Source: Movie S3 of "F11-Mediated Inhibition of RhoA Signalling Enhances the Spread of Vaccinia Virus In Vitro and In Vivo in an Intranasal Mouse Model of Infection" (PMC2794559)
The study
F11 is a viral protein that binds the host GTPase RhoA, a regulator of the actin cytoskeleton. The authors made recombinant vaccinia viruses lacking F11 (ΔF11L) or carrying a point-mutated F11 (F11-VK, valine 305 and lysine 307 changed to alanine) deficient in RhoA binding, and compared them with the wild-type Western Reserve strain in cultured cells and in mice.

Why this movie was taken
It is the F11-VK member of a set of three; the other two show Western Reserve and ΔF11L. A confluent monolayer of BS-C-1 cells (monkey kidney line) under agarose is infected with F11-VK virus encoding YFP-A3, a viral core protein. Left: phase contrast. Right: YFP-A3 fluorescence, marking infected cells. 5x objective. Filming starts when YFP-A3 is first detected in a single infected cell, about 8 h post infection, and lasts 48 h. Images were collected every 10 min; the 73 frames of the file suggest about 40 min per frame. The clock is hours:minutes; it reads 00:00 in both first and last frames, probably because it restarts every 24 h. No scale bar.

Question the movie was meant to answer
With this mutant virus, does the infected area change over time, at what rate, and what happens to the shape, contacts and position of the cells in the monolayer?

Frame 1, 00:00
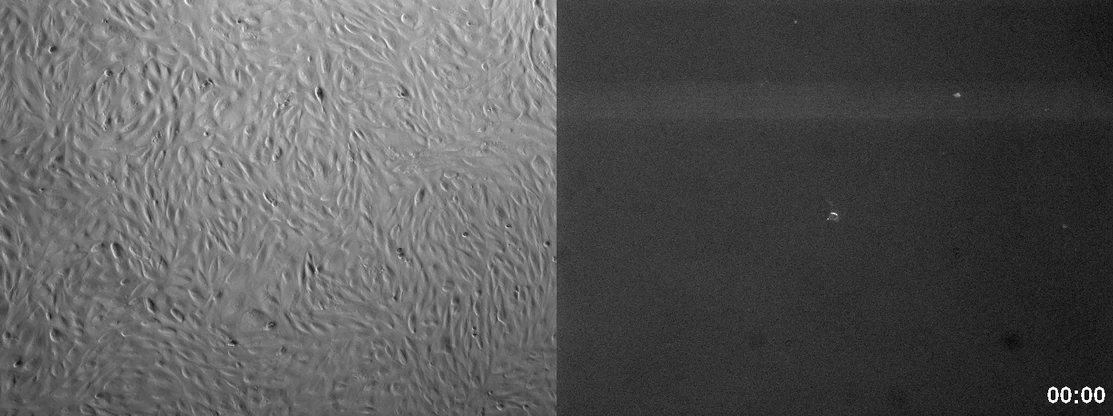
A confluent sheet of BS-C-1 kidney cells is hosting the start of a vaccinia infection, apparently from one cell. Vaccinia replicates in cytoplasmic factories. A3 is a core protein made late, after viral DNA replication, so YFP-A3 reports a cell that is already assembling virions and lags behind viral entry by hours. Agarose limits drift of released virus, so the infected area should grow mainly by transfer to neighbours, helped in wild-type infection by actin-propelled virions and by movement of infected cells. RhoA normally sustains contractility, adhesion and cortical actin. In other work, F11 binds RhoA and blocks its downstream signalling, which loosens contacts, promotes migration and aids virus release. F11-VK binds RhoA poorly, so this movie asks how infection proceeds when that lever is largely lost.

At this moment YFP-A3 marks one small site near the centre, a bright arc with fainter patches, perhaps factories or cytoplasm around a nucleus, though 5x cannot settle this. The few isolated specks elsewhere may be debris or other early cells; later spread will tell. In phase contrast the spindle-shaped cells lie tightly packed in locally aligned, swirling streams, with no gap or obvious rounding around the infected site. The monolayer is therefore still essentially intact, giving the baseline for later changes.

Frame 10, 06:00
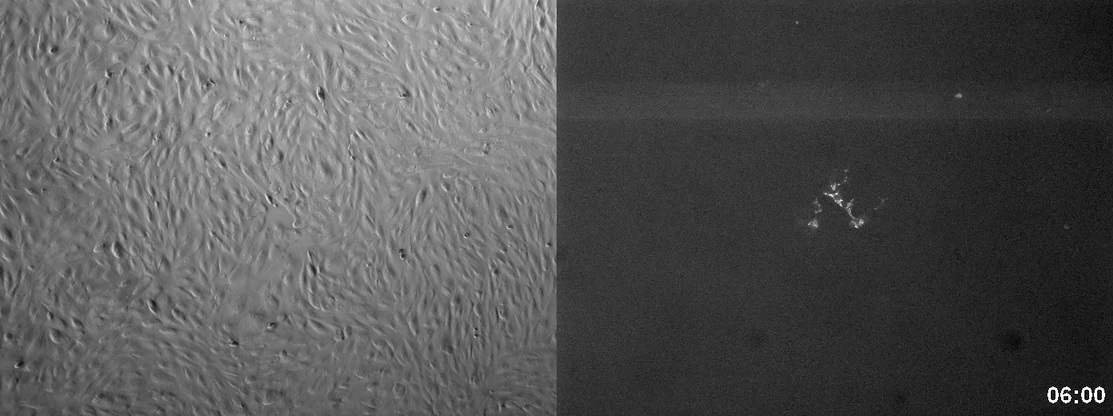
The infection has begun to extend beyond its starting site, and the cell sheet has already parted there. For roughly the first two and a half hours YFP-A3 stayed in one compact, elongating body, as expected while virions accumulate in the first cell. By about 04:00 it had become a branched, beaded chain, and from 04:40 a separate patch lay to one side, persisting at 06:00. The labelled area now spans a few cell lengths.

The separate patch most likely marks a neighbour that has reached late gene expression. Because that takes hours after entry, its infection probably began around or before the start of filming. F11-VK therefore still permits local spread.

In phase contrast, a smooth patch opens beside the first cell from about 03:20 and is plain by 04:40, with the chain lying along its bright, refractile edge and the new patch at its far side. The infected cells have probably let go of one another and pulled back, so the chain is their label gathered at a free edge rather than virions strung between intact cells. F11-VK thus does not abolish early contact loss, although the gap is only about a cell length across. The surrounding streams stay packed. The distant specks have neither spread nor obviously brightened, making debris more likely than early infection.

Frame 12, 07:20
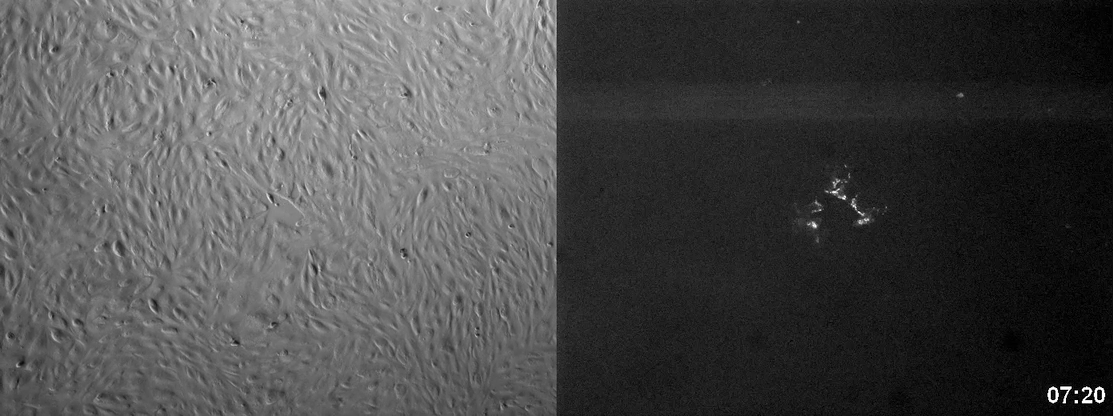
The infected focus is still expanding slowly, mainly through build-up of virus in and around cells already marked at 06:00. The side patch of YFP-A3 brightens and gains a short downward extension by 07:20, with faint new signal on its outer side, while the original chain keeps its layout and puncta persist beyond its far end. Continued late gene expression and core assembly in the first neighbours would explain this. The faint signal may be virions reaching adjacent cells or newly late-stage cells. Background dims at 07:20, so small brightness differences are unreliable.

The gap between the labelled arms widens somewhat, and the cells of the chain now line it as one taut, refractile edge. A second, smaller slit also starts to open on the outer side of the chain, between it and the upper cells. Infected cells are probably retracting and losing contacts on both sides of the first cell, so F11-VK does not abolish this cytopathic shape change. A very thin sheet of cytoplasm across the gap cannot be excluded at 5x. Surrounding streams remain packed and the distant specks do not spread.

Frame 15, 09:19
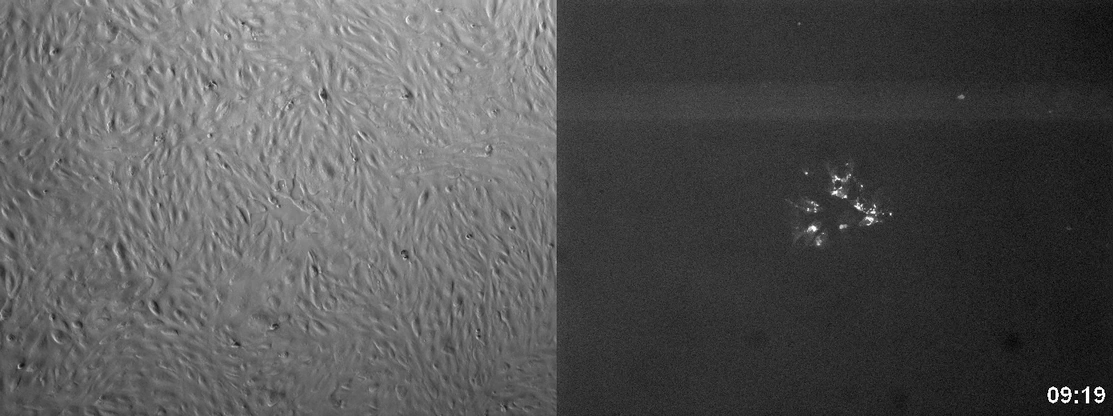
Vaccinia is reaching late gene expression in more cells of the same small focus, so the infection is filling in more than advancing outward. A new YFP-A3 body appears at 08:40 in the unlabelled middle of the focus, in a cell at the gap's lower border, and is clearly brighter by 09:19. Such a quick rise suggests a cell infected hours ago that is now making core protein, rather than one just entered by virus. An isolated punctum also persists beyond the upper side of the focus, perhaps virus at or in another neighbour.

The older signal is resolving into clusters, which favours several infected cells over branches of one cell, and the "downward extension" of the side patch now looks like a separate cell. The upper cluster rings a small dark oval that in phase contrast is a round opening holding a bright fragment, so it is probably a hole between cells rather than a nucleus.

The first gap is no longer widening: cells on its lower and side borders push thin extensions back into it. Meanwhile the slit on the outer side of the upper cluster opens into a wedge, so contacts are still being lost nearby. The surrounding streams stay confluent, with no mass rounding or outward migration.

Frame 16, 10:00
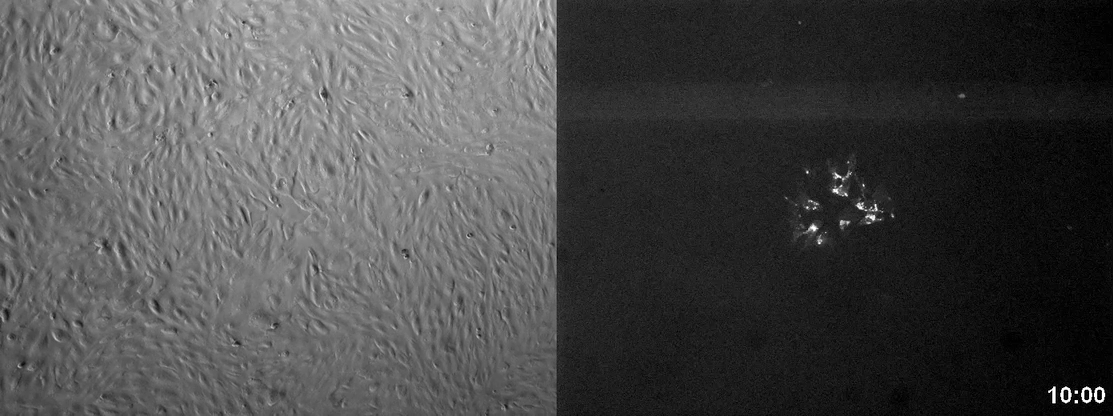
The infected cells are mostly consolidating, with late-stage virus still held in the same small focus after another 40 minutes. The main YFP-A3 clusters keep their positions, and the body that appeared at 08:40 in the middle brightens, so that cell is accumulating core protein. Signal in several clusters looks more continuous than punctate, as expected if cores accumulate through the cytoplasm.

At the margin, faint YFP-A3 reaches a little further from the upper cluster, and a weak spot lies beside the outermost puncta at the far end of the original chain. These may be neighbours just entering late expression or virions at cell edges. The background is darker again at 10:00, which makes dim signal easier to see, so this is only tentative evidence of advance.

The two small gaps, one on each side of the thin bridge formed by the original chain, stay open without clearly widening, and broad cell extensions cover part of the lower one. Infected cells therefore still spread and pull locally, but the surrounding monolayer stays confluent and aligned, with no cells streaming away. Any spread here is short-range, probably from cell to adjoining cell.

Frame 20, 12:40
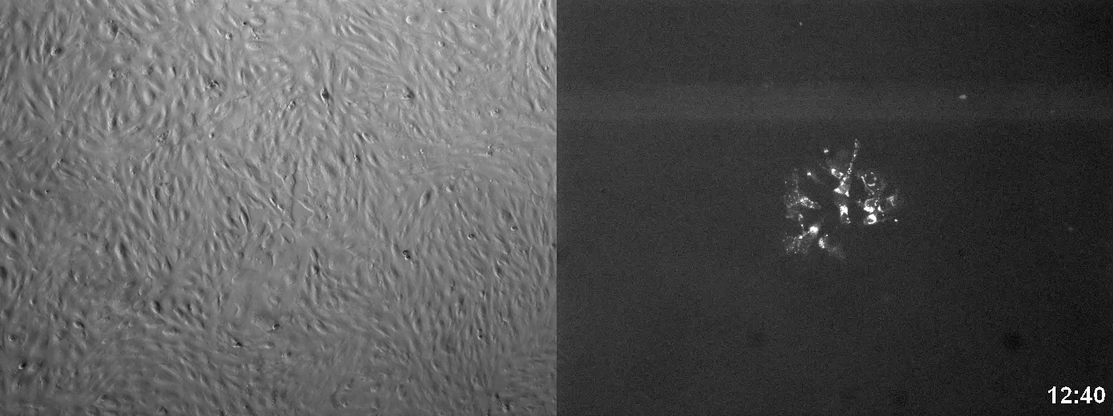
The infection is now advancing outward by about one cell at several margins, while one infected cell at its centre moves across the gap. The faint signal beyond the upper cluster, only tentative at 10:00, has become a straight, beaded line of YFP-A3 that lengthens outward through 12:40. Virions are probably gathering along a cell edge or thin process there, though this could also be a slender neighbouring cell becoming labelled.

On the side of the original chain, puncta gather by 11:59 around a dark oval that is probably a nucleus, as expected for a neighbour reaching late expression. Puncta also increase along the opposite margin, and diffuse signal strengthens below.

The middle cell first spreads a broad, faintly labelled sheet over the gap floor, then narrows and shifts about half a cell length toward the upper cluster. Its move divides the open space, and the chain beside it is stretched to a thin bridge between two clear gaps. F11-VK infection thus allows limited cell movement and contact loss, but this movement runs within the focus rather than outward. The surrounding monolayer remains confluent, so local transfer to neighbours explains the growth better than migration.

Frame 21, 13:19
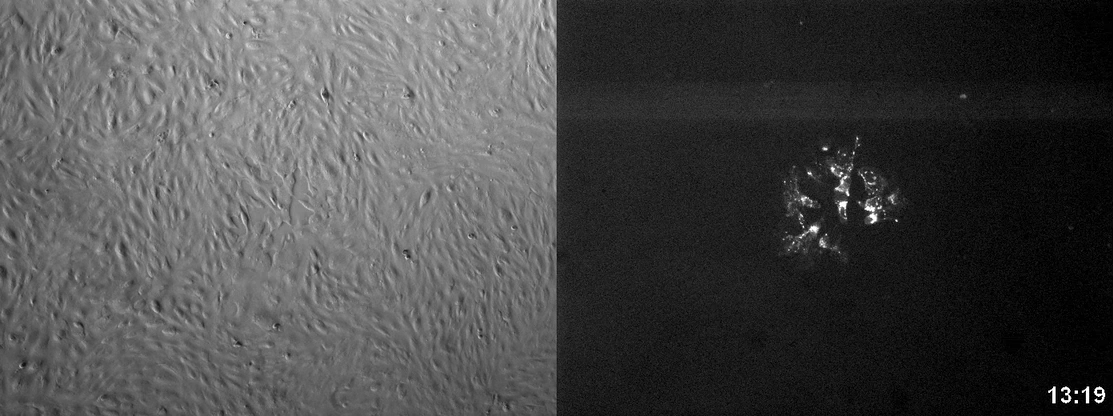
Cells inside and just around the focus are filling with late viral product, while the outer limit of infection barely moves in these 40 minutes. Fainter YFP-A3 now spreads on both sides of the straight, beaded line near the upper cluster, and the line stands out less from its surroundings, although puncta still mark its tip. This favours labelled cells lying along the line over one isolated, virus-filled projection, without excluding a projection. Puncta and hazy signal also increase in the clusters on either flank. The darker background exaggerates this haze, but the new puncta suggest a real gain.

The dark oval between the middle cell and the neighbouring cluster is now outlined by label and is a gap: in phase contrast it is smooth, with sharp cell edges, and only a thin strand left from the original chain still crosses it. The strand probably carries tension between cells that have otherwise let go. The middle cell continues to edge toward the upper cluster and has become narrow and upright, so infected cells do move a little, into the space between them. The outermost bright punctum stays put and the surrounding streams remain confluent, with no movement of infected cells out of the focus.

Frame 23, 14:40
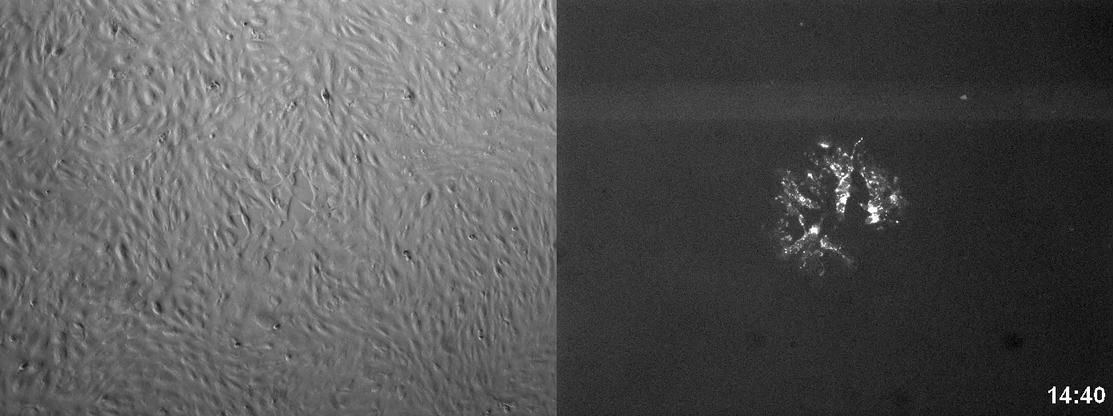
The infection is advancing again, by up to about one cell width and mostly on the side of the original chain and below it. Separate YFP-A3 puncta and short curved clusters appear there by 14:40 where there had been only haze. The background is brighter at 14:40, so darker surroundings cannot explain them. They are probably neighbours entering late expression after infection hours earlier. The opposite margin mainly brightens, and its outermost punctum stays put, so spread is uneven.

Inside the focus, the middle cell has closed up against the upper cluster, and their labels now form one upright column. It has travelled most of a cell length since its label first appeared, so some infected cells can migrate, though inward and only briefly. The beaded line near the upper cluster keeps its base while its tip bends sideways, as a flexible process or thin cell edge carrying virions would.

The gaps on the outer side of this column stay sharp-edged, still divided by the one thin strand, and a further smooth patch is clearing below the column's free end. Cells are probably continuing to retract from one another there. The surrounding streams stay confluent, without obvious outward migration.

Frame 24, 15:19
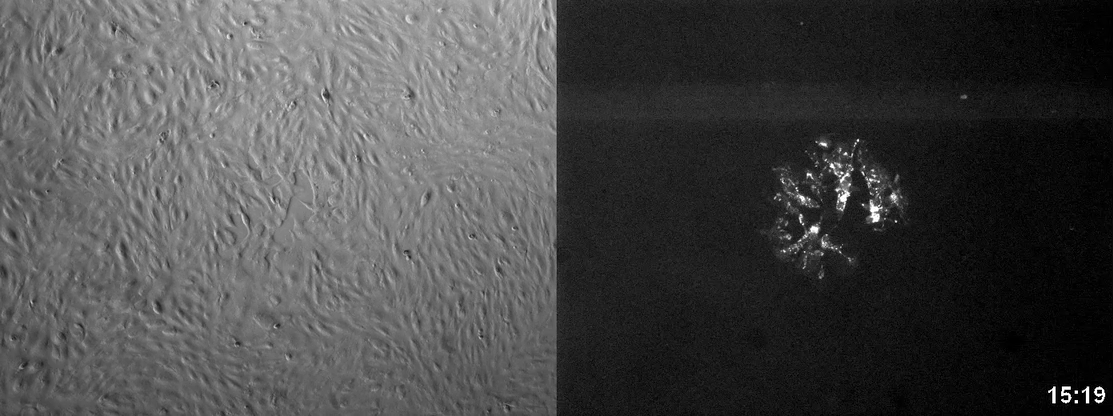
The infection mostly consolidates over these 40 minutes: cells already in late expression keep their YFP-A3, and the outer limit hardly moves. On the flank of the side cluster, the bright body and outlying punctum stay in place, while label more clearly outlines dark ovals, probably nuclei or thin areas, and faint strands reach marginally outward. Soft signal also rims the original chain's side and the lower margin. These could be thin cell edges carrying virions or neighbours starting core synthesis, but the background darkens again at 15:19, so I would not count the haze as advance. Growth so far looks stepwise, as expected if each new cell needs hours between entry and detectable A3.

The gaps inside the focus are joining. In phase contrast, cells at the free end of the middle column draw back, so the smooth space runs as a nearly continuous strip along the column and past its tip, crossed only by the thin strand from the original chain. Infected cells are therefore losing their last contacts locally. The surrounding monolayer stays packed, with no infected cells visibly leaving. The distant specks still seed nothing, supporting debris.

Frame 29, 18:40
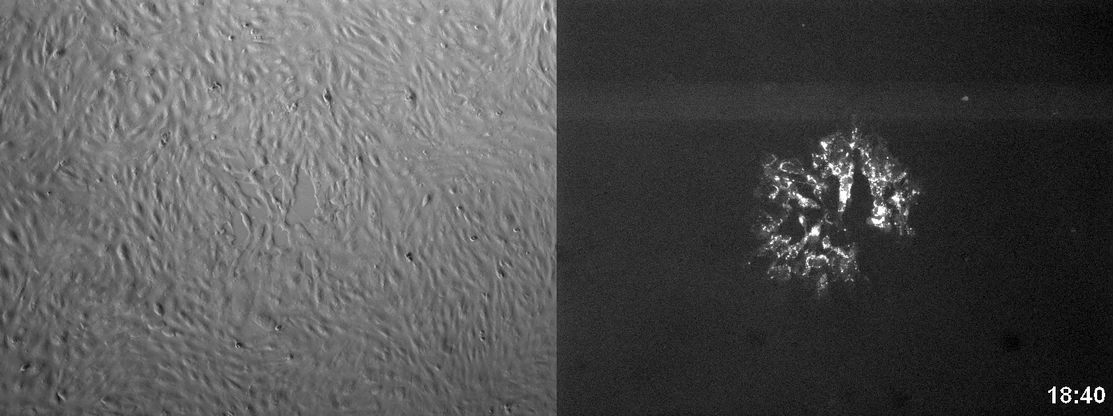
The infection is advancing around most of its edge by roughly half to one cell length in over three hours, while cells in the infected centre lose more of their contacts. New YFP-A3 appears gradually on the outer flanks, at the apex and below, first as haze or scattered puncta and then as curved clusters. Some clusters ring dark ovals, probably nuclei of neighbours entering late expression. The older bright bodies keep their positions, so cell-to-cell transfer explains this growth better than migration.

In phase contrast, the last strand across the gaps beside the middle cell gives way between 15:19 and about 16:00 and its stump shrinks back into the cluster on the chain's side. The two openings become one large, smooth-edged gap, about a cell length or more across, matching the unlabelled area in the focus. Such recoil suggests the strand was under tension, so these cells probably still contract while their contacts fail. Similar patches open on the other side of the column, leaving infected cells drawn into narrow strands. F11-VK thus permits some contact loss, perhaps through other cytopathic effects or residual RhoA binding. The beaded line now borders this gap as a cell edge. Cells outside the focus remain packed.

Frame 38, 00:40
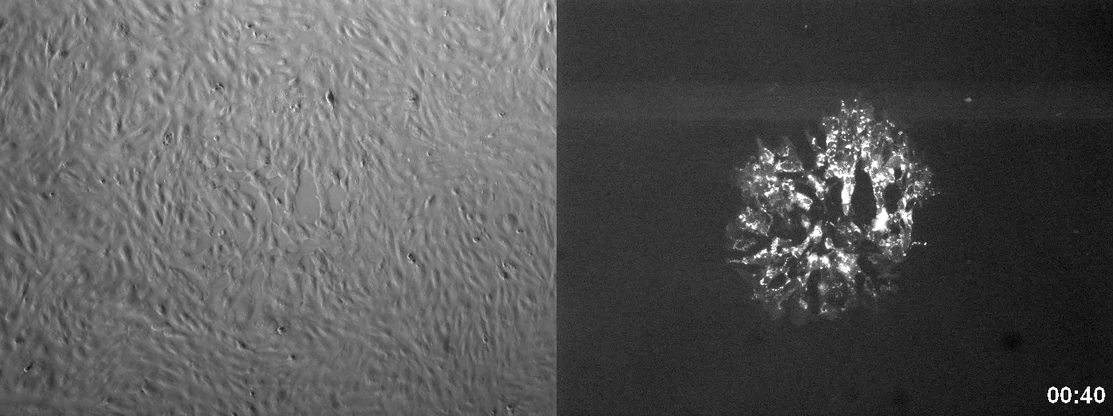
Infection is still moving out from cell to adjoining cell, by roughly one cell length around most of the edge in the six hours to 24:40 (the clock has restarted). The labelled area has grown by about four-fifths, the front's fastest sustained advance so far. Haze and puncta appear first at the lower and outer flanks, then gather into curved clusters around dark ovals, probably nuclei of neighbours entering late expression. The notch between the lower cluster and the original chain's side partly fills the same way, making the focus rounder. Its oldest bright bodies hold their positions, so infected cells are not carrying the front outward by migrating.

Radial, beaded lines of YFP-A3 lead the front at the lower flanks, probably virions along thin processes or cell edges; 5x cannot distinguish these or show actin tails.

The main central gap persists with sharp edges but barely widens, while label builds up in the cells bordering it. From about 20:00 a second, rounded gap opens on the outer side of the bright strand beside it, reaching roughly a third of its size by 24:40, so contacts are also failing in cells that were labelled later. Contact loss still remains local: the focus has not opened into a clearing, and the surrounding monolayer stays packed.

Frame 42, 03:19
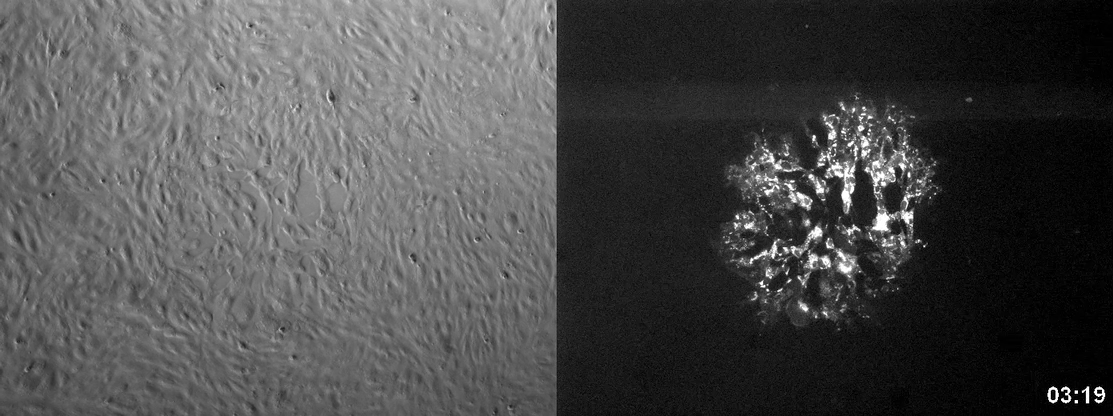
The infection creeps outward by at most about half a cell length in these two hours and 40 minutes, while the older centre loses more of its cell cover. Along the outer flank beside the gaps, YFP-A3 puncta multiply among those already present, so cells there are probably making more virions before the front moves on. A weakly, evenly labelled rounded body becomes clearer at the lower margin, probably a cell newly making A3 and not yet packing most of it into particles.

The short beaded line projecting from the lower flank stays anchored, and its bright tip bends without advancing, which fits a flexible process carrying virions better than a migrating cell.

In phase contrast, smooth patches on either side of the main gap look more distinct, and their unlabelled counterparts are sharper, though the darker background exaggerates this. Infected cells are probably retracting into strands. The gaps remain separate, and the uninfected sheet stays packed.

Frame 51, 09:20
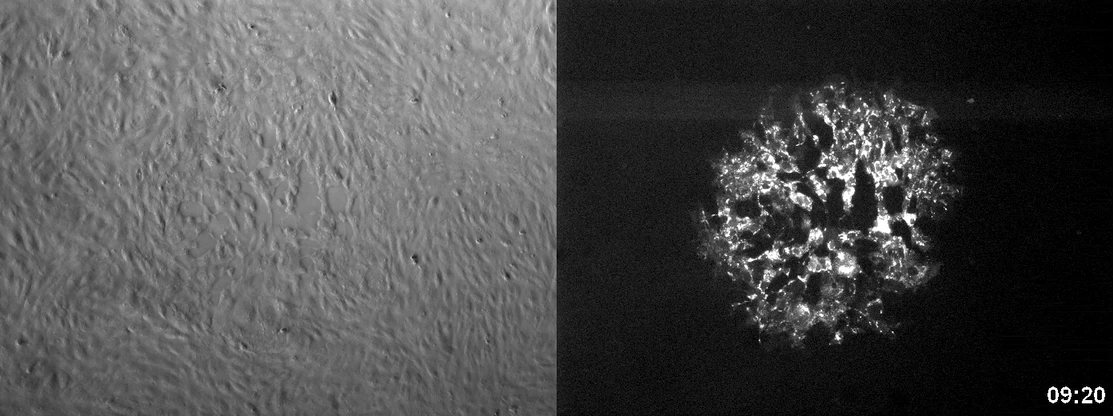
Infection keeps passing from cell to adjoining cell, taking the front out by roughly half to one cell length in these six hours and enlarging the YFP-A3 area by about a third. The advance is gradual on nearly all sides. In the notch between the apex and the neighbouring flank, faint, then granular label appears in a cell from about 07:20, probably a neighbour reaching late expression; as it closes the notch it encloses a smooth, unlabelled space that looks like another gap. The bright older bodies hold their places, so infected cells still do not carry the front by migrating.

Behind the front, the cell sheet is loosening at more sites. Between 05:20 and 06:40, a strand beside the brightest body shifts and slants as the adjacent unlabelled space opens, suggesting a lost contact or retraction. Cells below the free end of the middle column also draw back, so by about 08:40 the main gap runs round its tip and joins the space on the other side. In phase contrast, smooth patches are distinct on the opposite flank too, so gaps form as infection ages locally. Apart from this merger they remain small, while the uninfected monolayer stays packed.

The rounded body at the lower margin becomes more granular, consistent with, but not proof of, A3 packing into virions.

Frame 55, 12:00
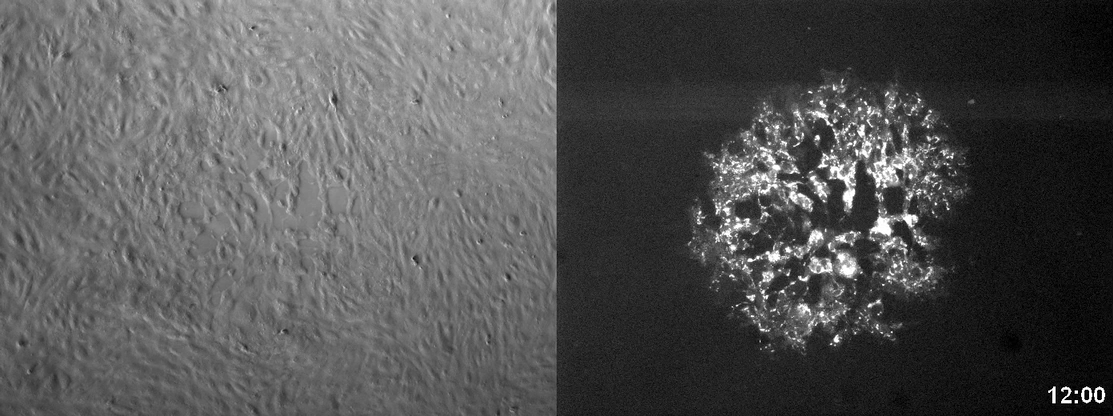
Infection keeps passing outward at the same slow pace: the front gains roughly a third to half a cell length on most sides in these two hours and 40 minutes, enlarging the YFP-A3 area by perhaps a tenth to a sixth. The background is brighter at 12:00, so I rely on new puncta at the margins rather than on haze.

Just behind the front, cells seem to be moving from making A3 to packing it. On the lower flank beyond the brightest body, fairly even label becomes more granular and dotted, as expected if cores are assembled into virions and spread through the cytoplasm. The short projection at the lower margin shifts and becomes less distinct by 12:00, which fits a flexible or retracting process.

The centre, by contrast, is nearly static. Its gaps keep their outlines, and the strands and bright bodies between them hold position. Loss of contacts has therefore paused rather than spread into a clearing, and the outer sheet stays packed.

